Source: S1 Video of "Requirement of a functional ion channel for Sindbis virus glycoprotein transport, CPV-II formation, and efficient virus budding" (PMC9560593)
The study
The authors ask what the small Sindbis virus membrane protein 6K, an ion channel protein, does during virus assembly in cultured cells. They compare viruses and expression constructs with and without 6K, or with ion channels from other viruses in its place.

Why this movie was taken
It shows the 6K-containing (wild-type) envelope construct, to be compared with a matching one lacking 6K. A live BHK-15 (baby hamster kidney) cell was co-transfected with two plasmids: a YFP plasma membrane marker (green) and the viral envelope polyprotein E3-mCherry-E2-6K/TF-E1, in which mCherry labels the glycoprotein E2 (red). Overlap of the two looks yellow to orange. There is no virus infection, capsid or viral replication. Confocal imaging, 60x oil objective, 37°C, about 12 h after transfection. Single merged panel. The printed clock runs from 0 to about 6 min 58 s over 198 frames, about 2.1 s apart on average. Scale bar 10 µm.

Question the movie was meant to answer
Where in the living cell is mCherry-E2 found when 6K is present, relative to the plasma membrane marker, and how do the labelled structures behave over time?

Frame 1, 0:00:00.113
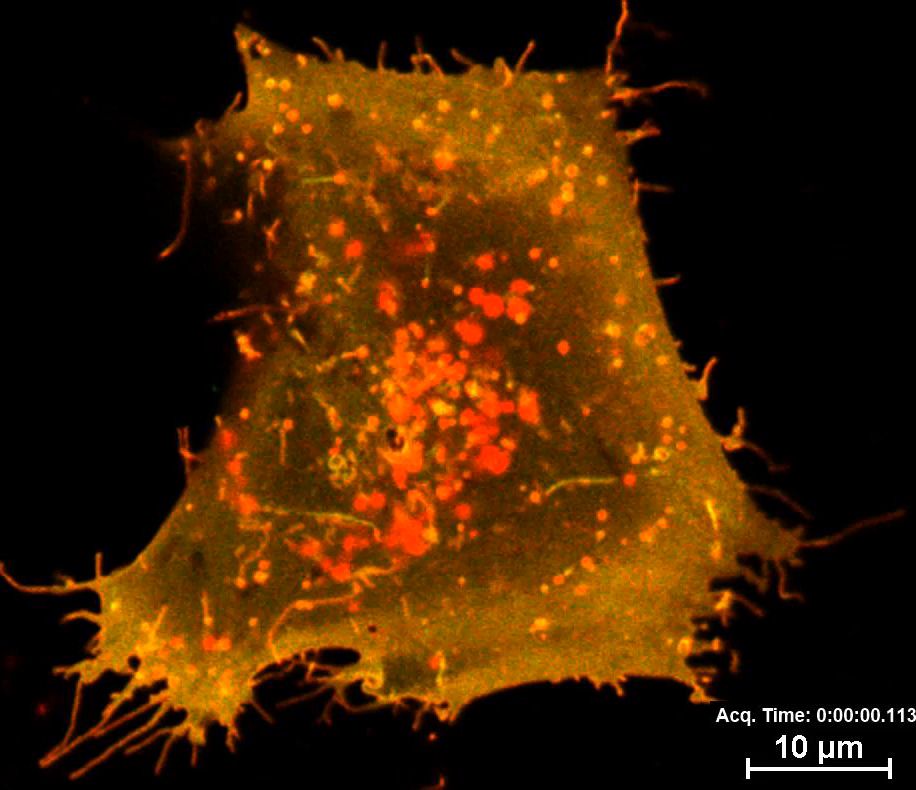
This transfected BHK-15 cell makes the Sindbis envelope proteins without capsid or viral RNA, so the movie tests how the membrane proteins travel on their own. In infected cells, the polyprotein is threaded into the ER and cut into E3-E2, 6K and E1. E2 and E1 pair, pass through the Golgi, where furin removes E3, and reach the plasma membrane, where virus buds. 6K, a small ion channel protein, may help this traffic, and the comparison is with a construct lacking it.

About 12 h after transfection, E2 has already reached the surface: mCherry overlaps the YFP membrane marker across the spread cell sheet and along its filopodia. A large pool remains inside. E2-rich bodies, some about 2 µm across, crowd the cell centre with little YFP, while smaller vesicles and rings toward the edge carry both labels. Thin tubules, several relatively richer in YFP, run between them.

The central bodies are probably Golgi-derived carriers, endosomes or lysosomes; without organelle markers I can't say which. Acidity could also dim YFP while sparing mCherry, exaggerating their E2 enrichment. One frame cannot show whether vesicles are heading outward or being internalized; their motion may help.

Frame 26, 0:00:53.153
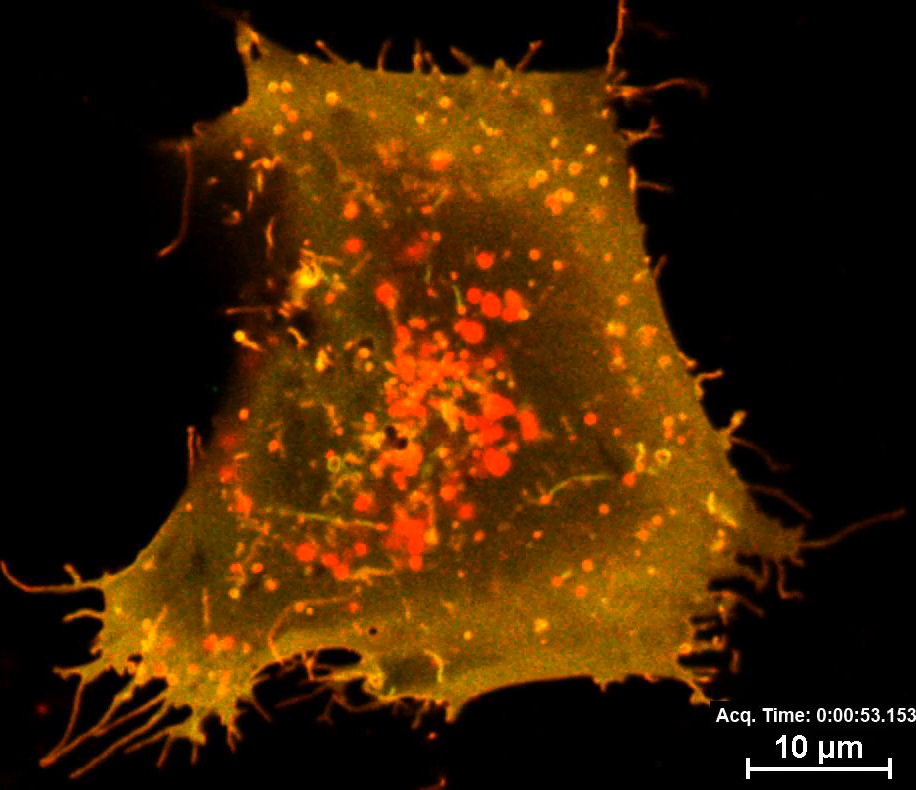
The cell keeps its E2 in two pools that behave differently. The large, E2-rich bodies at the centre mostly hold their places for 53 s, as a storage or late endosomal compartment might, while smaller vesicles and tubules rearrange around them. One E2-rich vesicle beside the cluster, if it is the same one throughout, stays nearly still, covers about 4 µm within some 8 s, then almost stops. Such stop-and-go movement fits motor transport along microtubules, but its path skirts the cluster rather than heading clearly outward.

Near one cell edge, a compartment carrying both E2 and YFP grows brighter and gains branching tubules, mainly from about 25 s. It is probably a sorting or recycling endosome remodelling its membrane, though Golgi-derived carriers merging or moving into focus are possible. The cluster of rings also loosens, while two long YFP-rich tubules persist. Surface E2 and most filopodia change little, so net delivery to the membrane is not resolved.

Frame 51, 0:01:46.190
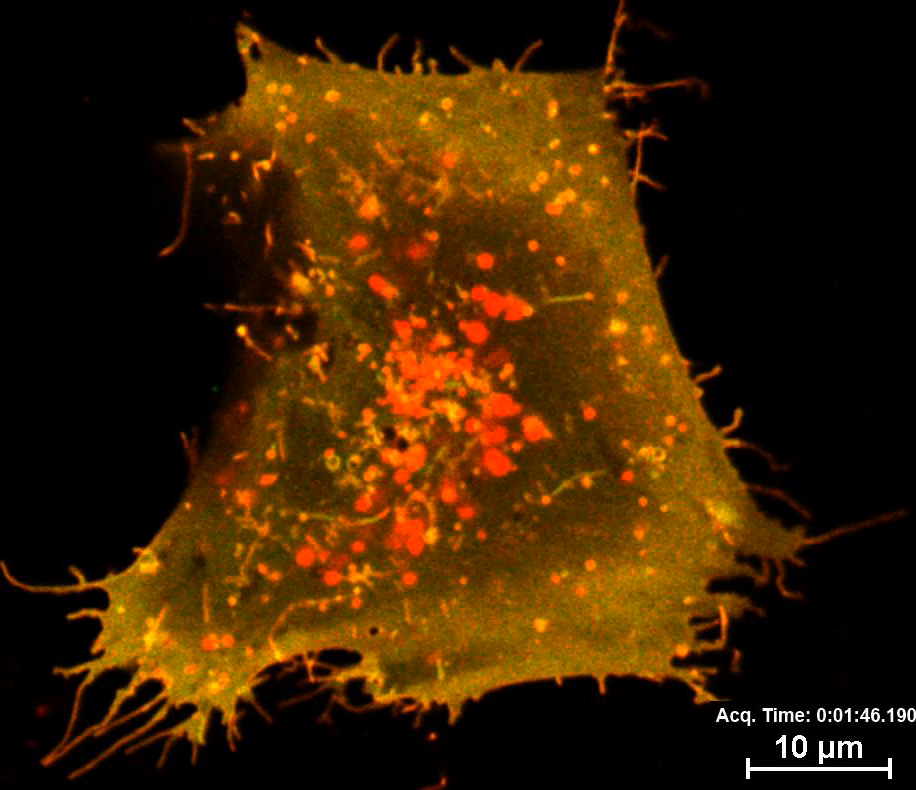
The cell keeps remodelling its mixed E2/YFP membranes while the E2-rich central store stays put. The branching compartment near the cell edge, brightest at about 1:00, now dims and loosens into small rings and short tubules. That fits an endosome splitting into carriers and weakens the idea of simple build-up, though some of it may have left the focal plane.

Beside the upper E2-rich bodies, a small E2-bearing vesicle heads outward from about 1:06 and draws a YFP-rich tubule out behind it. The tip covers about 2 µm in 11 s, roughly 0.2 µm/s, then stalls by 1:20 with the tubule just under 3 µm long. Motors pulling membrane along a microtubule would explain this run and pause, although I can't see whether the tubule arose from those bodies. One of the two older long tubules shortens and bends, so these tubules last for a minute or more but are not fixed.

Most large bodies barely move; one elongates and a few pack closer, without clear fusion. Surface mCherry has fallen by a little under a tenth while YFP holds steady, probably bleaching, so nothing here shows net delivery to the plasma membrane.

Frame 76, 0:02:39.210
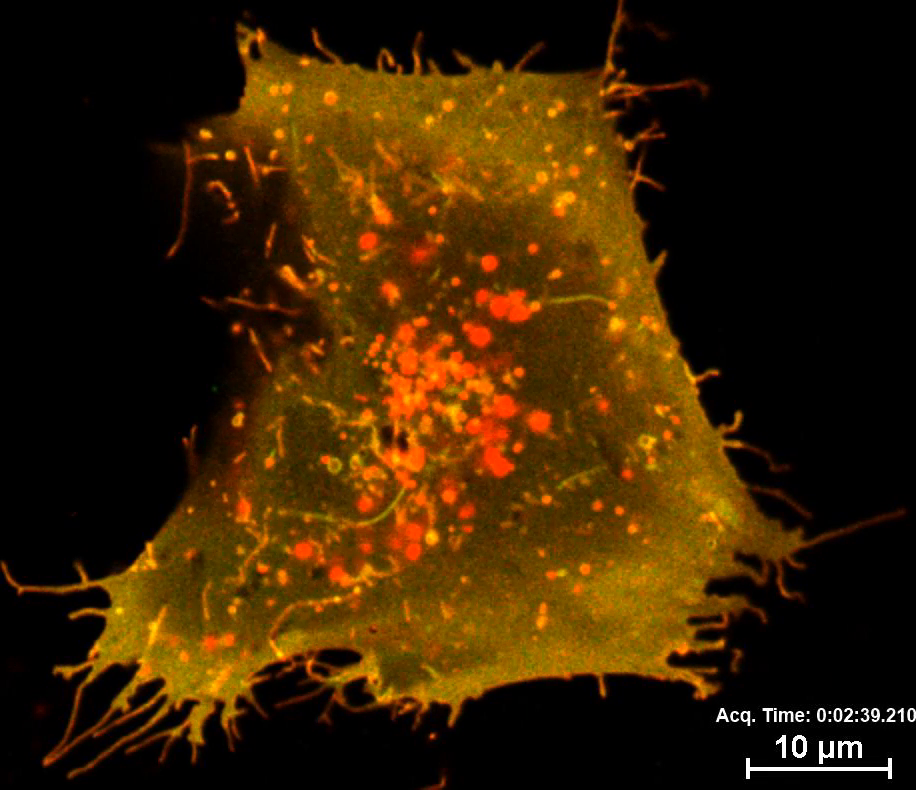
The cell is now extending the tubules that run between its E2-rich centre and its periphery. The YFP-rich tubule beside the upper bodies makes a second run: between about 1:55 and 2:03 the E2-bearing vesicle at its tip advances nearly 2 µm further outward, and the tubule, now about 5 µm long, holds. Its inner end stays roughly 0.7 µm from a small E2-bearing vesicle touching those bodies, with only faint signal between, so an origin there is possible but not shown. A second tubule, lower in the cell, lengthens and curves until its inner end reaches the central cluster, while a third, across the cell, dims. Motors pulling membrane along microtubules would explain this growth and pausing.

The tubules carry relatively little E2 compared with the vesicles at their ends, so the marker and E2 are probably being sorted apart, as in recycling endosomes.

The central cluster loosens into distinct small vesicles, and an elongated E2-rich body becomes smaller and dimmer, perhaps by fission or a shift out of focus. Most large bodies stay put. Surface mCherry is down about 12% from the start with YFP steady, as bleaching would produce, so the tubules cannot yet be called a delivery route.

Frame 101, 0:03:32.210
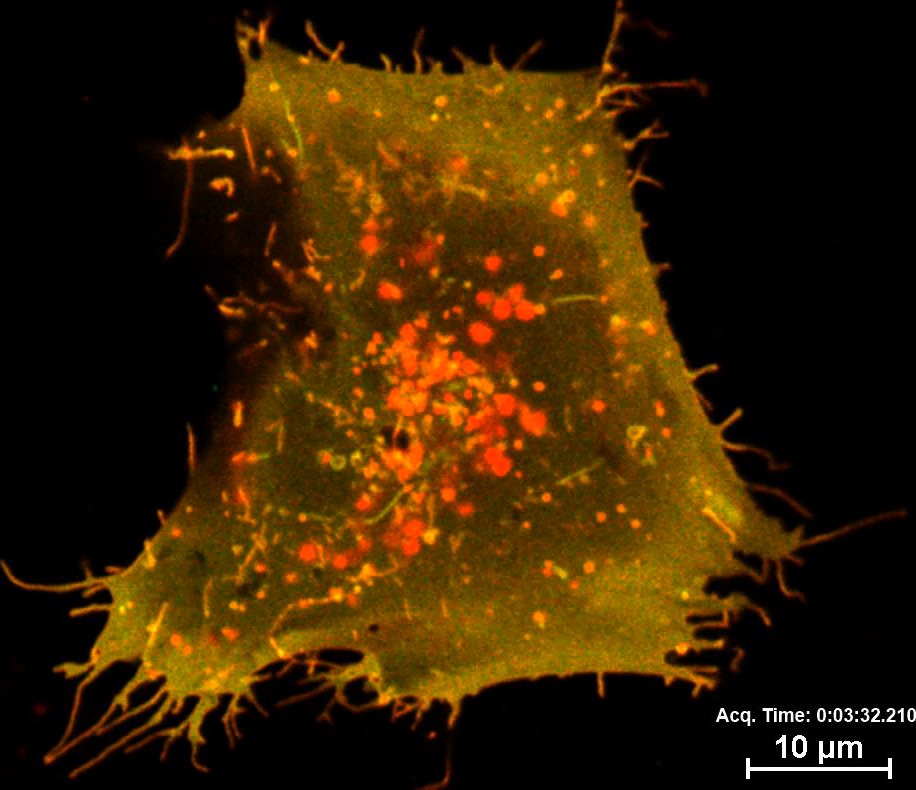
The cell's tubules now partly retract while new ones appear, so most look like short-lived carriers rather than permanent bridges between centre and periphery; one straight tubule across the cell has nevertheless lasted since the start. The YFP-rich tubule beside the upper bodies shortens from about 5 to just over 3 µm by losing its outer part. From about 2:52 the E2-bearing vesicle at its tip often stands just clear of the tubule end, while the inner end keeps its place. Fission releasing the vesicle, retraction, or a thin link too faint to see would look alike. The lower tubule comes apart in the middle, leaving its inner piece beside the cluster.

Meanwhile, a YFP-rich tubule near the upper cell edge becomes distinct by about 3:23. Another, carrying both E2 and YFP, extends near the opposite lower corner to about 3 µm by 3:15. This one could be a carrier near the surface, but equally internalized membrane or a surface fold. Near the cell margin, an E2-rich vesicle bearing a short YFP-rich tubule drifts almost 1 µm outward and the tubule goes with it, which favours a physical link and sorting.

The large E2-rich bodies largely hold their places. Surface mCherry is down about 16% with YFP steady, so no net delivery is seen.

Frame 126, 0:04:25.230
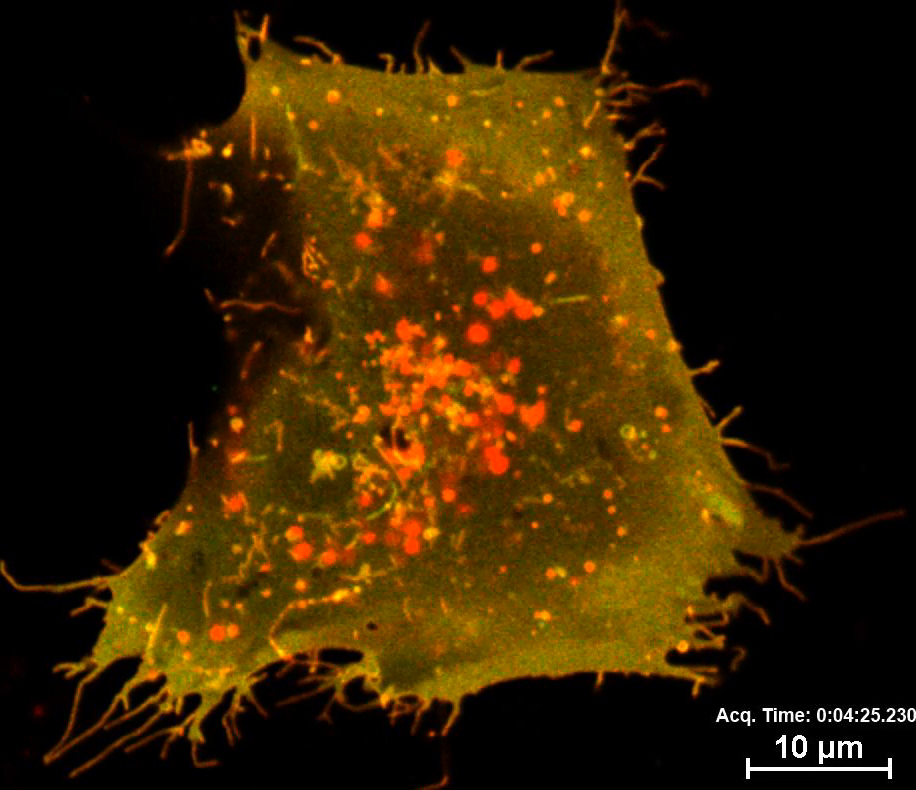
The cell is building another mixed E2/YFP compartment, this time beside the small rings flanking the central cluster. A small vesicle there brightens from about 4:08 and by 4:25 has become a lobed, branching mass about 2 µm across. The earlier edge compartment grew similarly before breaking up, so such bursts recur. It is probably a sorting or recycling endosome gaining membrane through fusion and pushing out tubules, although clustered Golgi-derived carriers or membrane entering focus remain possible. Its strong YFP sets it apart from the E2-rich bodies, perhaps because it is less acidic or holds more recently internalized surface membrane.

The inner piece of the lower YFP-rich tubule bends into a hook around the cluster. The straight tubule across the cell, present since the start, fades around 4:25 but its course can still be traced, so slight defocus is likelier than breakage. The mixed tubule near the lower corner has mostly disappeared, without visible fusion at the surface.

The large E2-rich bodies still barely move, apart from the upper group packing closer. Surface mCherry is down about a fifth from the start while YFP is steady, most simply by bleaching, so export and recycling remain indistinguishable.

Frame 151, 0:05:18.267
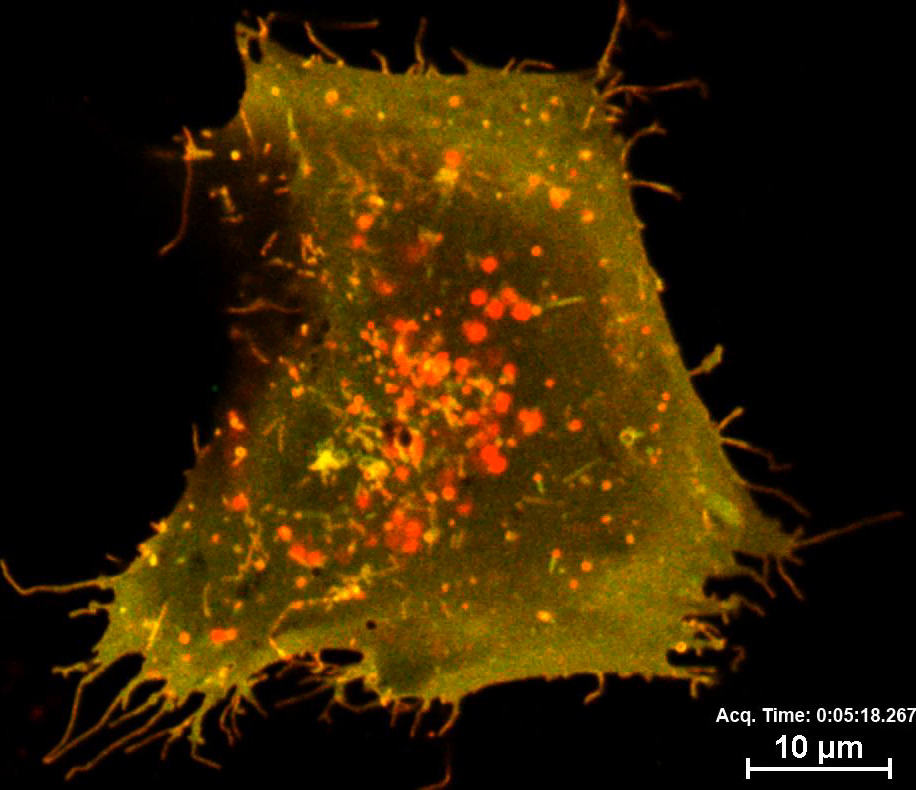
The cell consolidates its new mixed E2/YFP compartment instead of breaking it up as it did the earlier edge compartment. The lobed mass beside the cluster first branches toward neighbouring small rings, then draws into a compact, brighter body from about 5:01. Homotypic endosome fusion or tubule retraction could do this, though stacking or focus could also concentrate the signal. Growth therefore does not always end in rapid dispersal.

Nearby, tubules and vesicles carrying both labels align into a roughly 9 µm track between the cell margin and the cluster, clearest around 4:52, then break into scattered pieces by 5:18. They probably share a microtubule, but direction is unclear. The hooked tubule separates into two pieces at about 4:45; one fades by about 5:00 and a short fragment outlasts it, as fission would leave it, although the middle may have tilted out of focus. The upper YFP-rich tubule shifts about half a micrometre inward, bringing its inner end closer to the vesicle beside the upper bodies.

Two lower E2-rich bodies come into contact without clear fusion. E2-positive filopodia remodel, one sweeping out at an upper corner and another swelling at its tip, but this does not demonstrate new E2 delivery.

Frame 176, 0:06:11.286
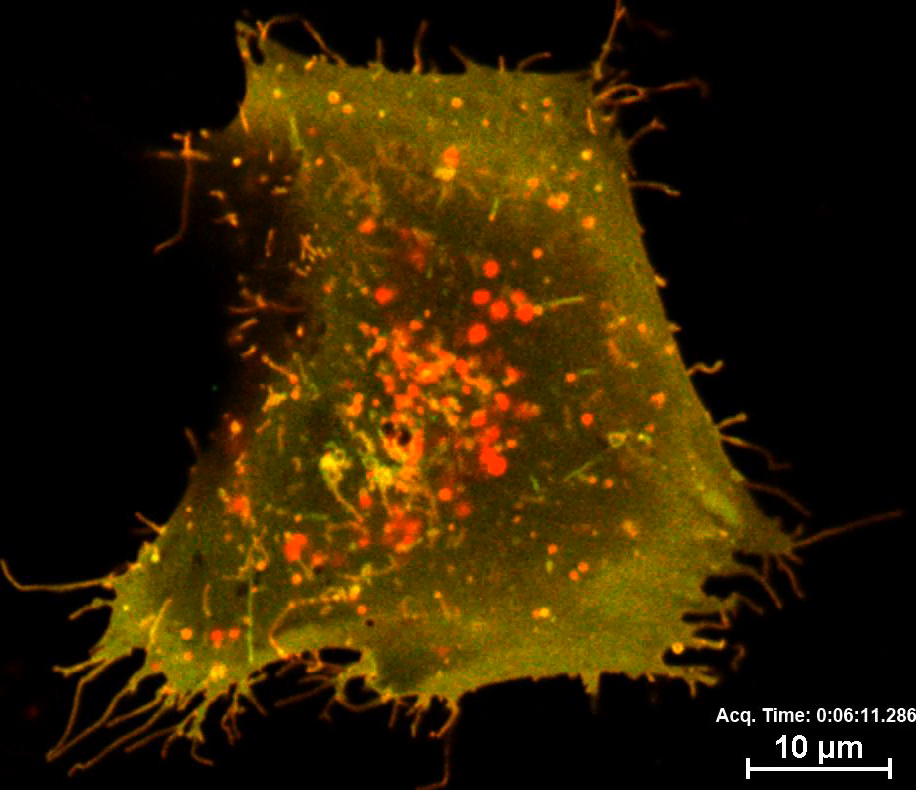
The cell now turns its compact E2/YFP compartment into tubules, so the consolidation was only a pause. A neighbouring small body against the central cluster brightens until about 5:43, then from about 5:54 both loosen and send out branches carrying both labels. By 6:11 the first is a dimmer, curled head with a tail about 4 µm long, and the second is a tangle reaching toward the lower E2-rich bodies. Motors pulling on endosomal membrane, perhaps helped by sorting coats, could do this. The clearly resolved tails favour remodelling over simple loss of focus, but their contents' destination is unknown.

Another mixed compartment brightens near the cell margin around 6:02. Farther down, a straight YFP-rich tubule starts at about 5:25 close to the cell edge and grows inward at roughly 0.2 µm/s, reaching about 6 µm by 5:52. It again carries little E2; an E2-bearing vesicle touches its base and moves off. Growth from the periphery toward the centre suits membrane pulled inward from the surface or a peripheral endosome, so not every tubule is an outward carrier. The upper tubule remains close against its vesicle.

Two touching E2-rich bodies near the lower corner separate, so that contact was not fusion. Most others hold position. Surface mCherry is down about a quarter from the start with YFP nearly steady.

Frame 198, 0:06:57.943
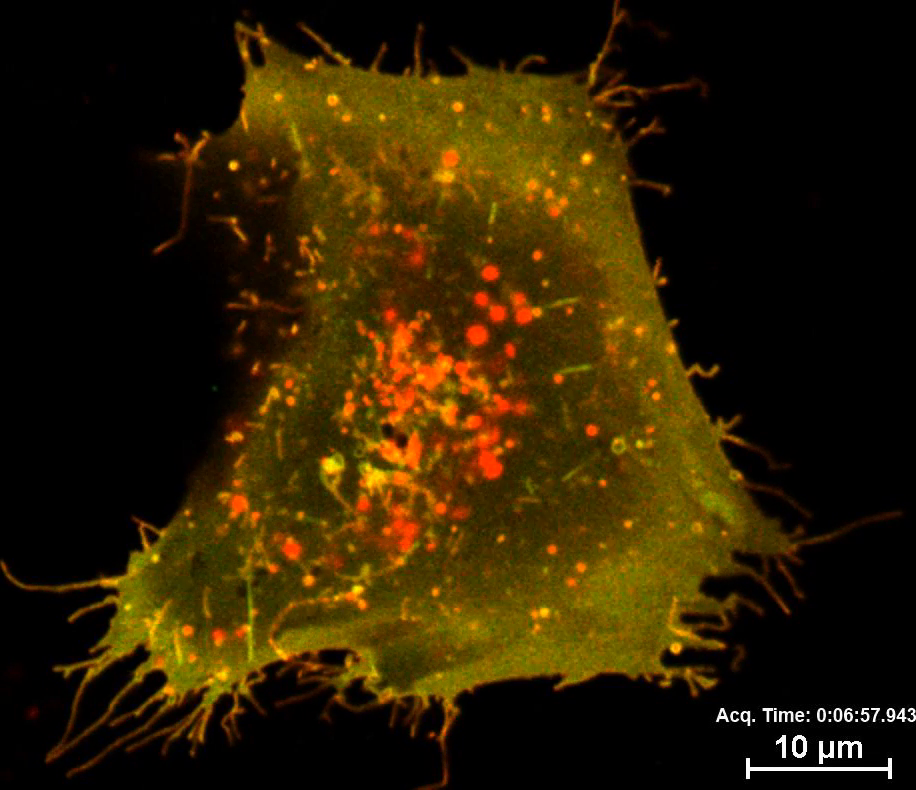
The cell stops dispersing its paired mixed E2/YFP compartments. The first keeps a compact head and its roughly 4 µm tail, while the second draws in some of its branches. Tubule extension therefore seems to stall or partly reverse, as when motor pull and membrane tension balance.

Between the upper E2-rich bodies and the cell edge, a short YFP-rich tubule just visible at 6:11 beside an E2-bearing vesicle lengthens to a little over 2 µm. This repeats the earlier vesicle-tubule pairing and favours sorting of the two proteins, though continuity is unproven. Two E2-rich bodies drift about 1.5 µm, one toward the central cluster while shrinking or leaving focus, the other toward the upper group. Most others stay put.

Throughout, E2 has shared the surface and filopodia with YFP while a large internal pool persisted. The mCherry signal has dimmed by about a quarter across sheet and filopodia alike with YFP nearly steady, which points to bleaching more than to E2 leaving the surface. The movie shows that E2 reaches the surface with 6K present; whether 6K matters requires the construct lacking it.

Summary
This BHK-15 cell makes Sindbis envelope proteins without capsid or replication. From 0:00, E2 shares the plasma membrane and filopodia with the YFP marker, while a large E2 pool stays inside. In infected cells, E2 and E1 pass through the Golgi to reach budding sites; here their route is inferred. The mCherry tag itself slows E2 delivery to the surface in infected cells (PMC4690852), so it may enlarge the internal pool. Most large, E2-rich central bodies barely move over seven minutes, as storage or late endosomal compartments might.

Smaller compartments carrying both labels remodel around them. One near the cell edge brightens from about 0:25 and loosens by 1:46. Another forms beside the cluster from about 4:08, becomes compact by 5:18 and extends a tail by 6:11. YFP-rich tubules grow at about 0.2 µm/s, one outward behind an E2-bearing vesicle from 1:06, another inward from the cell edge from 5:25, probably by motor pulling along microtubules. Several retract or break, but one lasts the whole movie.

The mCherry signal falls steadily by about a quarter in sheet and filopodia while YFP stays nearly level, most simply through bleaching.

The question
With 6K present, E2 is found both at the plasma membrane, including filopodia, and in abundant internal compartments. Every frame shown supports this, most clearly 0:00 and 1:46. The movie therefore answers the location question clearly, although one focal plane cannot fully separate surface from nearby membrane. In the companion movie of the construct lacking 6K, mCherry stays in internal bodies and is close to background over the YFP-labelled surface. That contrast supports a need for the 6K/TF region, but it rests on one cell each, display settings may differ, and that construct loses TF as well as 6K.

It answers the behaviour question partly. The E2-rich bodies are mostly stationary, whereas mixed vesicles and tubules remodel (1:46 to 6:57). I saw no vesicle fuse with the surface, and tubules grow both outward and inward, so export, recycling and internalization remain indistinguishable.

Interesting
1. The cell sheet's E2-to-YFP ratio drops between 0:00 and 6:57. Bleaching is the likeliest cause, because mCherry dims by a similar fraction in every sheet region and in filopodia, and mCherry bodies in the 6K-lacking movie also fade. Some net E2 internalization could be hidden beneath it, since the central bodies are too bright on the display to measure. Fixed-cell bleaching controls and surface antibody labelling would test it.

2. YFP-rich, E2-poor tubules repeatedly end at or lie beside E2-bearing vesicles (1:18, 2:39, 3:32, 6:57). The cell may sort the two proteins apart during recycling. Confidence is good for the pairing and moderate for a physical link: one vesicle led a growing tubule outward, and a pair near the margin drifted together. A lag between channels cannot explain pairs that persist while nearly still. Rab11, SNX and lysosome markers and nocodazole would help.

3. Filopodia are relatively richer in E2 than the sheet from the start: at equal YFP, their mCherry is roughly 15 to 30% higher, and the difference persists to 6:57. E2 may concentrate there, or internal YFP may raise the sheet's YFP signal. Confidence is moderate for the difference and low for its cause. Ratio imaging against a second membrane marker and surface-only E2 labelling would distinguish these.

